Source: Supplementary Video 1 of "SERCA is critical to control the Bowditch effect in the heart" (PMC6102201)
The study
The authors examine how the adult Drosophila melanogaster heart responds to increasing stimulation frequency, and whether two point mutations in the calcium pump SERCA alter this. They record heart wall movement and, in other flies, cytosolic calcium.

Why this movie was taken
It illustrates the preparation used to measure mechanical activity. The abdomen of a 7–11 day old fly is opened, with head, thorax and internal organs removed, and bathed in oxygenated artificial hemolymph. The handC-GFP reporter (green) labels cardiomyocytes and pericardial cells; it marks cells and does not report calcium. In the study, the edge of one labelled cell at one side of the heart is tracked as a readout of wall movement. Single panel. The printed clock runs from 0 to 8 sec over 250 frames; scale bar 80 µm. Not stated for this movie: whether the fly is control or mutant (probably control), whether it is electrically paced, and which objective was used.

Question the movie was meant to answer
Can movement of the heart walls be followed from the labelled cells, and what are its direction, size and rhythm?

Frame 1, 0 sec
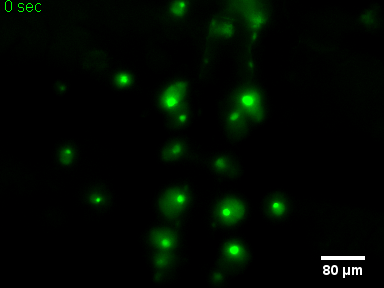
The adult fly heart is a muscular tube along the dorsal midline of the abdomen, one layer of cardiomyocytes thick, that pumps hemolymph through an open circulation. Its beat is myogenic: in fly heart generally, calcium enters through voltage-gated channels, triggers further release from the sarcoplasmic reticulum and activates circular myofibrils that narrow the tube. SERCA then pumps calcium back into the store so the wall can relax. Faster pacing leaves less time for that refilling, which is why the study tests SERCA mutants.

handC-GFP marks two cell types here. The large rounded cells, up to about 50 µm across and lying in two rows about 110 µm apart, are most likely pericardial cells, the nephrocytes that filter hemolymph; the compact bright spot in each is probably its nucleus. The cardiac wall itself is faint, seen best as two thin beaded lines at one end, probably cardiomyocytes edge-on, bounding an unlabelled lumen. Pericardial cells do not contract, but matrix tethers them to the heart, so paired cells should be carried along by the wall.

The cells are well separated with trackable edges, but one frame cannot say whether the heart is contracted or relaxed, and brightness says nothing about calcium.

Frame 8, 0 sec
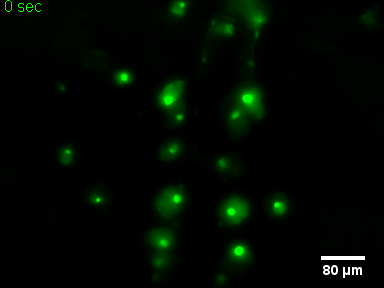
The heart wall is relaxing: over roughly a quarter of a second the two rows of pericardial cells move apart, so the opening frame caught the tube close to its contracted state. In the widest-moving pair the bright nuclei separate by about 15 µm, roughly 6 µm on one side and 9 µm on the other. The cells hardly move at first, then cover most of the distance within about 0.1 sec, and then almost stop, which suggests the wall has nearly reached its diastolic width.

Most outlying cells barely shift, so this is cardiac motion rather than drift; one beside the near end of a row slides 3-4 µm lengthwise with its neighbours, probably because matrix or alary muscle tethers it to them. Near the faint wall lines the spreading is only a few micrometres, and cells there also slide slightly lengthwise, so excursion varies along the tube.

Underneath, SERCA is probably clearing cytosolic calcium and letting crossbridges detach. In fly hearts, the elastic matrix and suspending alary muscles help pull the wall back outward. This movie shows the resulting movement, not the calcium.

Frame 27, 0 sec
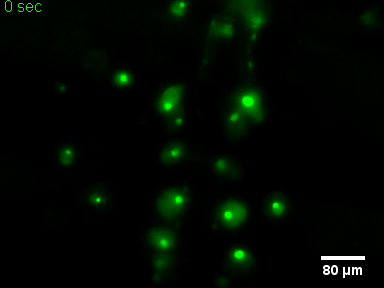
The heart holds in diastole for about 0.4 sec, then contracts and is already reopening. During the pause, the paired pericardial cells stay within about a micrometre or two of where relaxation left them, confirming that the wall had reached its resting width. The widest-moving pair then closes by about 12 µm within about 0.13 sec and has regained some 2 µm by the end, so the squeeze is abrupt and brief.

Contraction is uneven along the tube. The farthest pair turns first and has nearly regained its resting width, the pair nearer the faint wall lines closes by about 7 µm a little later, and the cells beside the lines hardly narrow at all. This fits excitation travelling toward the lines and weakening, or being passively resisted, near them.

The pull is also lengthwise. Cells in both rows, except the far end of one, slide the same way along the heart, away from the lines, by up to about 12 µm, and those closer to the lines do most of their sliding after the far pair has narrowed. This may be passive traction from the part contracting first.

Underneath, an action potential, spontaneous or paced, has probably triggered calcium release. The long rest would give SERCA time to refill the store.

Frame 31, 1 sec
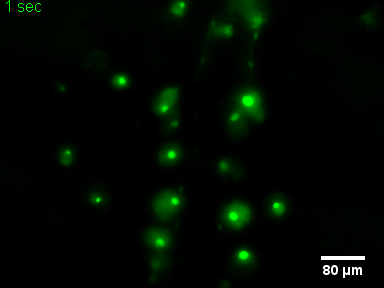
The heart wall opens again and this time goes past its resting width. Over about 0.13 sec the widest-moving pericardial pair separates by roughly 16 µm, about 6 µm on one side and 10 µm on the other, and ends about 6 µm wider than during the long pause. The squeeze before it was about 12 µm deep, so this release more than undoes it. The wall may have kept some tension during the pause, or elastic recoil, alary muscle or inflowing hemolymph may now pull it wider; the movie does not separate these. Opening begins about 0.8 sec after the first relaxation, a provisional rhythm near 1.2 Hz.

The faint wall lines also bow outward by several micrometres on one side, supporting the idea that the wall carries these cells. Near the lines, motion is lopsided: one row moves about 6 µm outward and 4-5 µm lengthwise, while the opposite cells stay put. An outlying cell beside the moving row follows it, so not every outlying cell is a fixed reference; it is probably tethered through matrix or alary muscle.

SERCA uptake and elastic recoil probably drive at least the first part of this release.

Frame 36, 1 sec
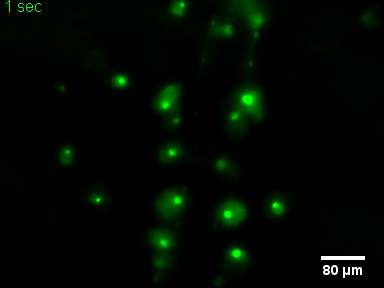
The heart barely rests before it contracts again. The widest-moving pericardial pair drifts outward by only a micrometre or so and holds its diastolic width for less than 0.1 sec. It then closes by about 15 µm, roughly 5 µm on one side and 10 µm on the other, accelerating to the end, so the squeeze is probably unfinished. The pair beyond it, farther from the faint wall lines, closes at least as much, while outlying cells scarcely move.

The earlier pause lasted about 0.4 sec, so beat spacing is uneven and my provisional 1.2 Hz should not be taken as a steady rate. A variable pacemaker is one explanation, since isolated fly hearts often beat irregularly. Despite the short rest, this stroke is already as large as the preceding relaxation, so enough calcium was probably available for release.

Cells nearer the wall lines slide lengthwise toward them by up to 7 µm, opposite to the previous contraction. The pull therefore differs between strokes or reverses within one.

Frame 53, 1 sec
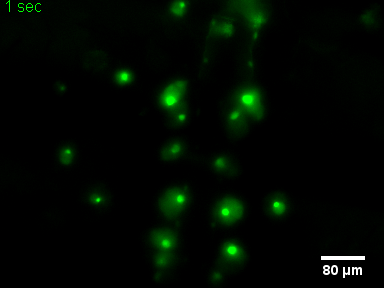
The heart completes one beat and starts another. The unfinished squeeze closes the tracked pericardial pair by a further 8 µm, the wall relaxes by about 14 µm over 0.2 sec, holds for nearly 0.2 sec, then contracts by about 16 µm within 0.15 sec. The two contracted widths match within a couple of micrometres, suggesting a reproducible systolic limit. Contraction onsets are now about 0.5 sec apart, near 2 Hz, so the 1.2 Hz estimate was too low for this stretch.

Relaxation recovers less than the roughly 24 µm of the whole preceding squeeze, yet it brings the pair back to within about 2 µm of its width in the first long pause. The wall therefore returns to the same resting width, and the wider opening before the big squeeze was a transient beyond it.

In the row opposite the still cells near the wall lines, a pericardial cell moves about 8 µm lengthwise toward the lines, mostly early, and does not slide back during relaxation. This slower displacement therefore seems partly separate from the circular beat; unlabelled longitudinal or alary muscle may contribute.

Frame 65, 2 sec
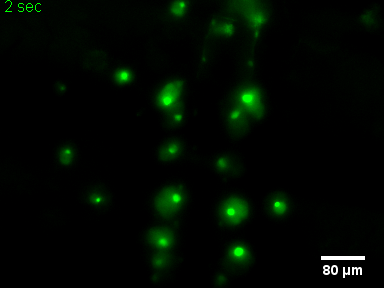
The heart wall relaxes from a fully developed squeeze and settles into diastole. The widest-moving pericardial pair stays close together for under 0.1 sec, then separates by about 17 µm, roughly 7-8 µm on one side and 10 µm on the other. Most of this takes about 0.13 sec, and the pair then widens only slowly. The spreading matches the squeeze before it and returns the pair to the width of its earlier rests, so the contraction has been fully undone.

Relaxation is staggered along the tube. In one row near the wall lines, pericardial cells still move 3-4 µm inward as the widest-moving pair holds still, then travel 7-10 µm outward, continuing after that pair has settled. This fits excitation, and then relaxation, travelling toward the wall lines, although delayed elastic drag through tethers remains possible. The opposite near cells again barely move.

SERCA uptake probably follows the same sequence, but GFP cannot show it.

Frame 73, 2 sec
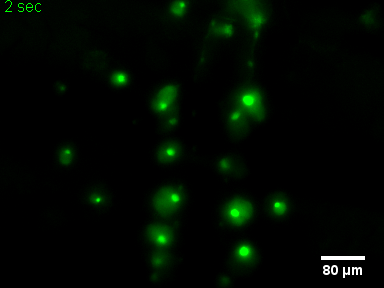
The heart widens again without contracting, opening beyond its usual resting width. The widest-moving pericardial pair first creeps outward, then speeds up, separating by about 9 µm in total. About 7 µm comes from one row, mostly in the last 0.1 sec, and its farther neighbour moves about 9 µm outward; both are still moving. The pair had already regained its resting width, so this is an added widening, slower than the release after a squeeze.

The near end leads. The opposite row acts earlier and largely lengthwise: its cells near the wall lines slide about 10 µm away from the lines and 8 µm outward, while a far cell moves about 6 µm toward the lines and then begins to turn back. That row shortens by roughly 16 µm, so this is not whole-preparation drift; unlabelled longitudinal muscle, or elastic recoil between segments, may be responsible. Adult fly hearts carry a ventral longitudinal muscle layer (PMC10822924).

The late one-sided widening could reflect hemolymph refilling or alary-muscle traction. An outlying cell beside that row stays put, so the movement is local. Slow calcium removal is a weaker explanation, since the wall had already relaxed.

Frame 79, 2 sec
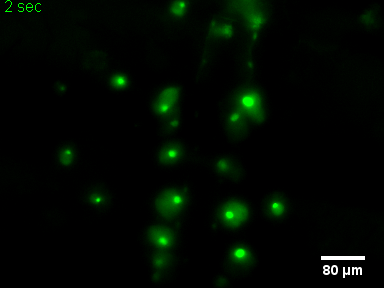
The heart wall finishes its late widening and turns almost at once into a new contraction. The widest-moving pericardial pair spreads only another 3 to 4 µm and pauses for about one frame. It then closes by about 16 µm in roughly 0.1 sec, with little slowing at the end, so systole is probably incomplete. Some 12 µm comes from the row that widened late and 3 to 4 µm from the other; the late row's farther cell also reverses, moving about 6 µm outward and then 13 µm inward. That widening was therefore the end of diastole, from filling or recoil, and did not block the next beat.

Most cells in both rows slide 2 to 5 µm away from the wall lines, mainly before the squeeze, so this lengthwise shift accompanies late relaxation. The outlying cell beside the late-widening row now follows it about 4 µm inward, suggesting a tether that pulls only under tension.

Closer to the lines, narrowing is only a few micrometres, again consistent with excitation starting at the far end. Renewed calcium release probably drives the squeeze.

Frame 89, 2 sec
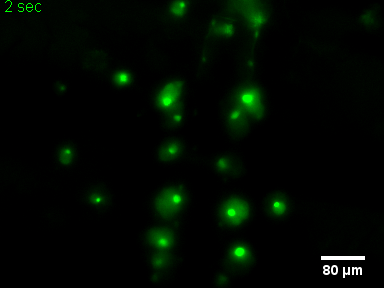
The heart wall completes its squeeze and relaxes back to its usual resting width. The widest-moving pericardial pair closes by a further 6-7 µm in under 0.1 sec, making the whole stroke about 23 µm. It then reopens by about 11 µm in roughly 0.15 sec and holds. More than half the stroke is unrecovered, but that is because the stroke began from the extra-wide opening; the pair now sits within about 2 µm of its earlier rests, so relaxation is probably complete.

The near cells of one row are still at their innermost position when that pair is already reopening, which again fits excitation travelling toward the wall lines. These cells also slide about 12 µm toward the lines and do not return, while the row's far end barely moves, so the row lengthens by roughly as much as it shortened in late diastole. The lengthwise motion I called partly separate from the beat therefore looks like a slower part of the cycle. Longitudinal muscle or elastic tethers could produce it. The outlying cell beside this row is drawn about 7 µm inward and toward the lines, probably through a tether.

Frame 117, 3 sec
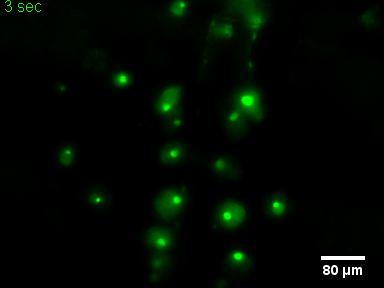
The heart rests for about 0.7 sec, then sends a contraction along the tube. During the rest the widest-moving pericardial pair stays within about 2 µm, at the same width as its earlier rests, so this is a stable resting width to which the wall keeps returning. A steady hold argues against slow calcium removal keeping the wall tense, though GFP cannot test that.

The squeeze closes this pair by about 14 µm, mostly from one row, to near the last systolic width, and the pair has reopened by about 6 µm at the end. The farther pair closes by 9-10 µm and has fully reopened, while the pair nearer the wall lines makes its 8 µm closing last and is still narrow. That order is the clearest sign yet of excitation travelling toward the lines, although passive drag may add to it. The cells beside the lines hardly narrow, so the beat is weak there.

Cells near the lines also slide up to 14 µm away from them, mostly late, probably pulled toward the contracting segment.

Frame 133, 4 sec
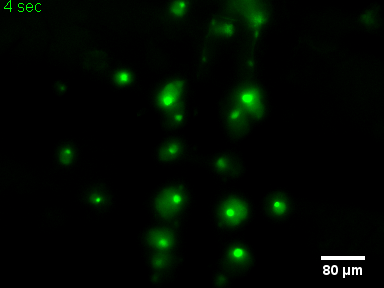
The heart fits a full beat into about half a second, with almost no diastolic rest. The widest-moving pericardial pair reopens by about 12 µm, past its last resting width, closes by about 20 µm within roughly 0.15 sec, then recovers about 13 µm, slowing near the end. The previous long rest gives way to closely spaced beats, so the rhythm remains irregular. A strong squeeze after so little rest suggests enough releasable calcium remained, perhaps helped by fast SERCA refilling, though GFP cannot show it.

When this pair has closed by about 9 µm, the pair nearer the wall lines has barely moved; it then closes by about 12 µm. This again supports excitation travelling toward the lines, although the farthest pair narrows almost together with the widest-moving one and gives no clear lead.

In one row, a cell near the lines slides about 14 µm toward them, mainly during the squeeze, and does not return during relaxation, again outlasting the circular beat.

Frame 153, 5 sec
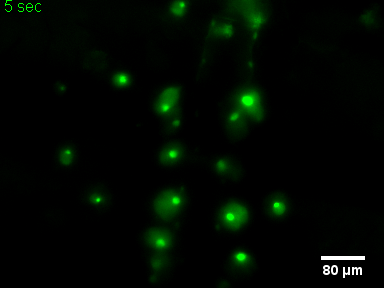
The heart rests for about 0.35 sec, then completes another contraction and opens past relaxation in its far segment. When the farthest pericardial pair has done about 7 µm of its 15 µm closing, the widest-moving pair has done 6 of 16 µm and the pair nearer the wall lines has scarcely started its 9-10 µm. This graded order gives the farthest pair the slight lead it lacked last beat and supports excitation travelling toward the lines.

Within about 0.13 sec of the narrowest point, the widest-moving pair regains its resting width, while the farthest pair opens about 9 µm beyond its own. So rapid a release fits prompt crossbridge detachment plus elastic recoil, probably with SERCA clearing calcium.

The near cell that slid about 14 µm toward the lines last beat stays there through the rest, then slides about as far back during this squeeze and relaxation. Because its return waits for a beat, simple slow recoil is unlikely; changing tension between segments or in unlabelled longitudinal muscle is more plausible.

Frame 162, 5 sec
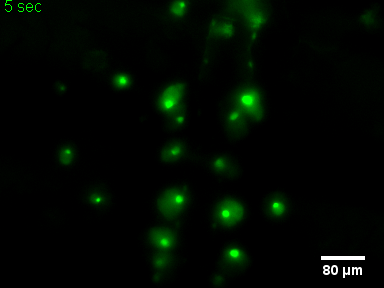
The heart opens past its resting width and, after a pause of less than 0.1 sec, makes one of its largest contractions so far. The widest-moving pericardial pair first opens by about another 10 µm beyond the resting width it had already regained, so elastic recoil, filling or alary-muscle pull may be adding to simple relaxation. It then closes by about 24 µm in roughly 0.16 sec and stops, as does the farthest pair after closing about 27 µm, so systole is probably near its limit.

When these two pairs have made about 70% of their strokes, the pair nearer the wall lines has made about 40% of its 16 µm. The near cells in one row also move late, about 10 µm inward and 10 µm toward the lines. This supports excitation travelling toward the lines, but again the farthest pair shows no clear lead.

The big stroke begins from a wider opening, so extra filling or stretch may add to it. Enough calcium was probably releasable despite the short pause, but GFP cannot show whether SERCA refilled the store.

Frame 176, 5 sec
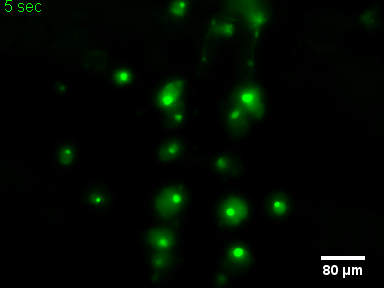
The heart wall relaxes about halfway from its large squeeze, then rests. The widest-moving pericardial pair opens by about 13 µm, roughly 4 µm on one side and 8 µm on the other, nearly all within 0.2 sec, then stays within 1-2 µm for about 0.3 sec. The farthest pair opens by about 10 µm. This width is within a micrometre of the rest before last beat, so the wall is back at its resting width and the extra 10 µm it opened before the squeeze was a transient widening beyond rest.

The pair nearer the wall lines opens by 6-9 µm without a clear lag, so this release does not reveal a travelling order. In one row, near cells slide another 7 µm toward the lines, partly creeping on during the rest, and an outlying cell follows, probably through a tether. Slow elastic or longitudinal-muscle tension could explain this.

SERCA has probably lowered calcium by the rest, but GFP cannot show it.

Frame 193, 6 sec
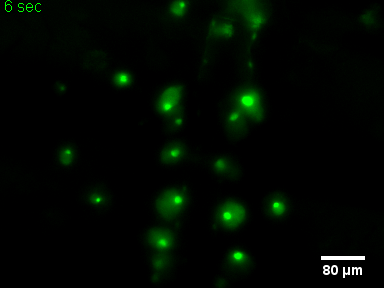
The heart ends a rest of about 0.6 sec with a contraction that sweeps along the tube. The pericardial cells hold still for another 0.3 sec, then the widest-moving pair closes by about 14 µm within 0.13 sec and recovers about 6 µm. It had opened by about 13 µm before the rest, so it returns near the same systolic width. A short stroke after a long rest, against 24 µm from a wider start, suggests that starting width strongly sets stroke size, rather than store refilling alone.

By the end, the farthest pair has closed by about 10 µm and fully reopened, the widest-moving pair is partly open, and the pair nearer the wall lines is still narrow. The lines themselves have drawn inward by a few micrometres. This again supports excitation travelling toward them.

Near cells in one row slide 8-13 µm away from the lines, undoing their recent shift only once a beat begins. Traction from the contracting segment probably resets them.

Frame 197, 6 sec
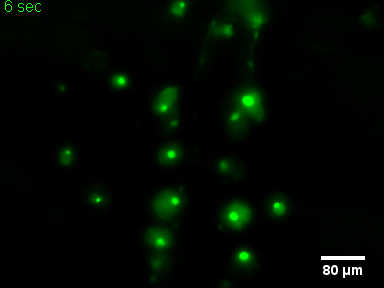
The heart wall relaxes strongly, opening past the width it held during the last long rest. Over about 0.13 sec the widest-moving pericardial pair separates by some 17 µm, roughly 5 µm on one side and 12 µm on the other, ending about 9-10 µm wider than that rest. The farthest pair, already back at its resting width, opens another 15 µm, so that width was not its relaxation limit. The wall may have kept some tension during the long rest, or may now be overshooting through recoil or alary-muscle pull.

The three far pairs open together, each covering about two-thirds of its travel in the first half and then slowing, so this phase shows no travelling order. Near the lines, one row moves 6-8 µm outward with its wall line and an outlying cell, while the opposite near cells scarcely move, probably because they are held more firmly.

SERCA is probably clearing calcium, though GFP cannot show it.

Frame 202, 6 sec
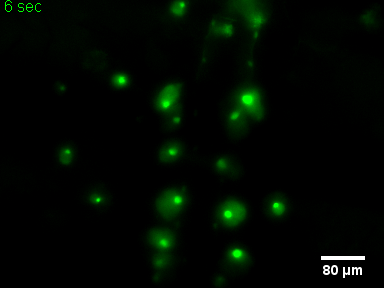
The heart turns its wide opening into a new contraction almost at once. The widest-moving pericardial pair holds its widest position for about 0.1 sec, then closes by about 15 µm in roughly 0.1 sec, some 5 µm on one side and 10 µm on the other. It does not slow by the end, so systole is probably incomplete. The extra opening beyond rest was therefore a brief state before the next beat, not a new resting width.

A grouping is emerging: for the fourth time, counting the beats around the first second, a rest and a modest squeeze are followed by extra opening and a prompt, larger stroke. Such coupled beats could come from uneven pacemaker firing or re-excitation, while extra stretch may enlarge the second stroke.

The farthest pair closes by about 18 µm, together with the widest-moving pair. The pair nearer the wall lines closes by only 6 µm and slightly later, weakly supporting travel toward the lines. Near cells in one row again slide about 7 µm toward the lines. Sufficient calcium was probably releasable, but GFP cannot show it.

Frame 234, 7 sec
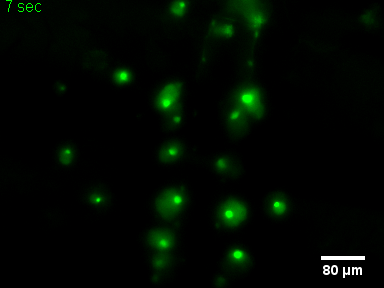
The heart finishes its large squeeze, relaxes partway, rests for about 0.7 sec and then begins another contraction. The widest-moving pericardial pair closes by a further 9 µm, making the stroke about 24 µm, and reopens by about 14 µm within roughly 0.25 sec. It then holds within a micrometre or so, at the same width as the last long rest. This supports the coupled pattern of a large stroke followed by a long pause, so irregular pacemaker firing is more likely than slow relaxation.

After the rest, this pair closes by about 4 µm while the pair nearer the wall lines keeps its width and the cells beside the lines even spread by about 3 µm, consistent with excitation travelling toward the lines.

In one row, near cells are pulled about 6 µm toward the lines during the squeeze and reopening, creep 2 µm farther through the rest and slide back only as the new contraction begins. Their reset precedes local narrowing, supporting traction from the far segment. The outlying cell beside them also creeps toward the lines during the rest, by about 4 µm, and is only starting to return, so its tether probably transmits the pull with a delay. SERCA had time to refill the store, though GFP cannot show it.

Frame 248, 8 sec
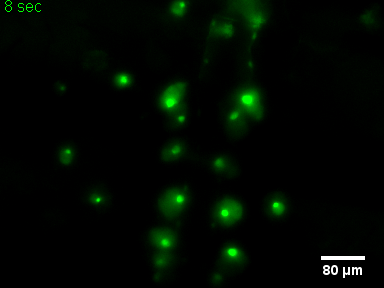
The heart repeats its coupled pattern a fifth time: after the rest, a modest squeeze gives way to extra opening and a prompt, larger contraction. The widest-moving pericardial pair closes by another 5 µm, about 9 µm in all, opens by about 14 µm over 0.2 sec, then barely pauses before closing by about 21 µm. The second onset follows the first by only about 0.4 sec. Uneven pacemaker firing or re-excitation fits this, with stretch from the wider start probably enlarging the stroke.

The pair nearer the wall lines is narrowest just as the widest-moving pair is already reopening, and has done about 40% of its next closing when the two far pairs have done about 75%. Excitation probably travels toward the lines. Near cells in one row slide about 10 µm away, then back within the large stroke. Their outlying neighbour follows about 0.1 sec behind, sliding a similar distance away and only partly back, as a compliant tether would allow.

Labelled cells thus report inward-outward wall motion of about 9-24 µm in the widest-moving pair, in an irregular rhythm. SERCA's role remains inferred.

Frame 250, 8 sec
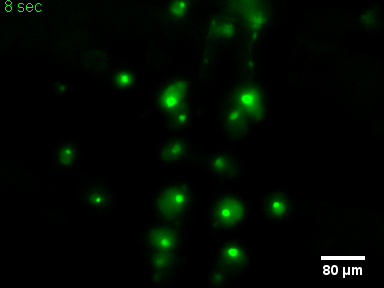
The heart reaches the turning point of its last large squeeze, and the far end begins to relax as the movie stops. In about 0.06 sec the widest-moving pericardial pair reopens by roughly 3 µm, mostly in the final step, and the farthest pair by about 1-2 µm. The stroke of about 21 µm noted before was therefore essentially complete.

The pair nearer the wall lines hardly moves, while near cells in one row still travel 1-2 µm inward and about 2 µm toward the lines. These shifts are small but progressive, and they fit the earlier order in which the far end releases first, with passive traction still an alternative. The outlying cell beside that row keeps following, by about 2 µm, again probably through a tether.

Crossbridges at the far end are probably starting to detach as SERCA and other calcium removal lower cytosolic calcium, which GFP cannot show. The movie ends before this relaxation, or any pause after it, can be measured.

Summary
The fly heart is a thin-walled muscular tube. In fly hearts generally, calcium release activates circular myofibrils that narrow it, then SERCA uptake and elastic recoil let it reopen. Here pericardial cells, which matrix tethers to the cardiac wall (PMC3708815), carried that motion. The heart began near systole, relaxed within the first second, and started about twelve further contractions in 8 sec, averaging roughly 1.5 Hz. Squeezes and the main release phases usually took 0.1-0.2 sec.

The heart kept returning to the same resting width, within about 3 µm, but rests varied from under 0.2 sec to about 0.7 sec. Strokes alternated throughout: a modest squeeze of roughly 9-17 µm from rest, an opening past the resting width, then a squeeze of about 20-24 µm, and usually a long rest. In five of these six pairs the second beat followed within about 0.4 sec; in the other, near 2 sec, a slow widening delayed it to about 0.9 sec. In every contraction the segment nearer the faint wall lines narrowed last. Some cells also slid lengthwise, often staying displaced until another beat. GFP shows none of the calcium handling.

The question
This movie answers the question largely for this one heart. Labelled cells can be followed, and the direction is clear: the rows move inward in systole and outward in diastole. The tracked pair sits about 85 µm apart in the first and last frames, about 100 µm at rest, and 104-113 µm at the widest openings. Full strokes reached about 24 µm there and 27-28 µm in the farthest pair. The rhythm is measurable and irregular; the printed seconds advance every 30 frames, so timing is good to about 0.03 sec if frames are evenly spaced.

The tracked cells are probably pericardial, so their motion is only a proxy for wall displacement. One side moved about twice as far as the other, so a single edge would misstate total narrowing. Some nuclei brightened or dimmed as cells slid, so part of the motion is probably out of plane. Genotype effects, pacing and SERCA activity cannot be judged.

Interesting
1. Beats alternated small and large through the whole movie, the larger starting from an opening past rest and both ending at similar contracted widths. This could mean uneven pacemaker firing or re-excitation, with stretch or calcium loading enlarging the second. Intact adult flies alternate retrograde and anterograde beats under neural control (PMC12965717), but here every measurable wave ran the same way. I am confident of the pattern, not its cause. Record membrane potential and calcium with wall motion, and vary pacing interval and filling separately.

2. The segment nearer the wall lines contracted about 0.03-0.05 sec after the far end in every beat, and the cells beside the lines barely narrowed in most modest beats. Excitation probably travels toward the lines, but passive drag could contribute, and the farthest pair led only slightly, mainly in modest beats. I am confident of the order and moderately sure of the cause. Image calcium or voltage along the tube, or pace each end in turn.

3. Near cells in one row slid about 7-16 µm lengthwise and often stayed displaced through rests, while opposite cells barely moved sideways. In the close pairs the slide away from the lines began with the modest squeeze and reversed with the large one. Longitudinal muscle, traction between segments or uneven tethers could explain this. I am confident of the asymmetry, but dissection could have caused it. Label muscle and matrix, cut selected attachments, and compare intact flies.

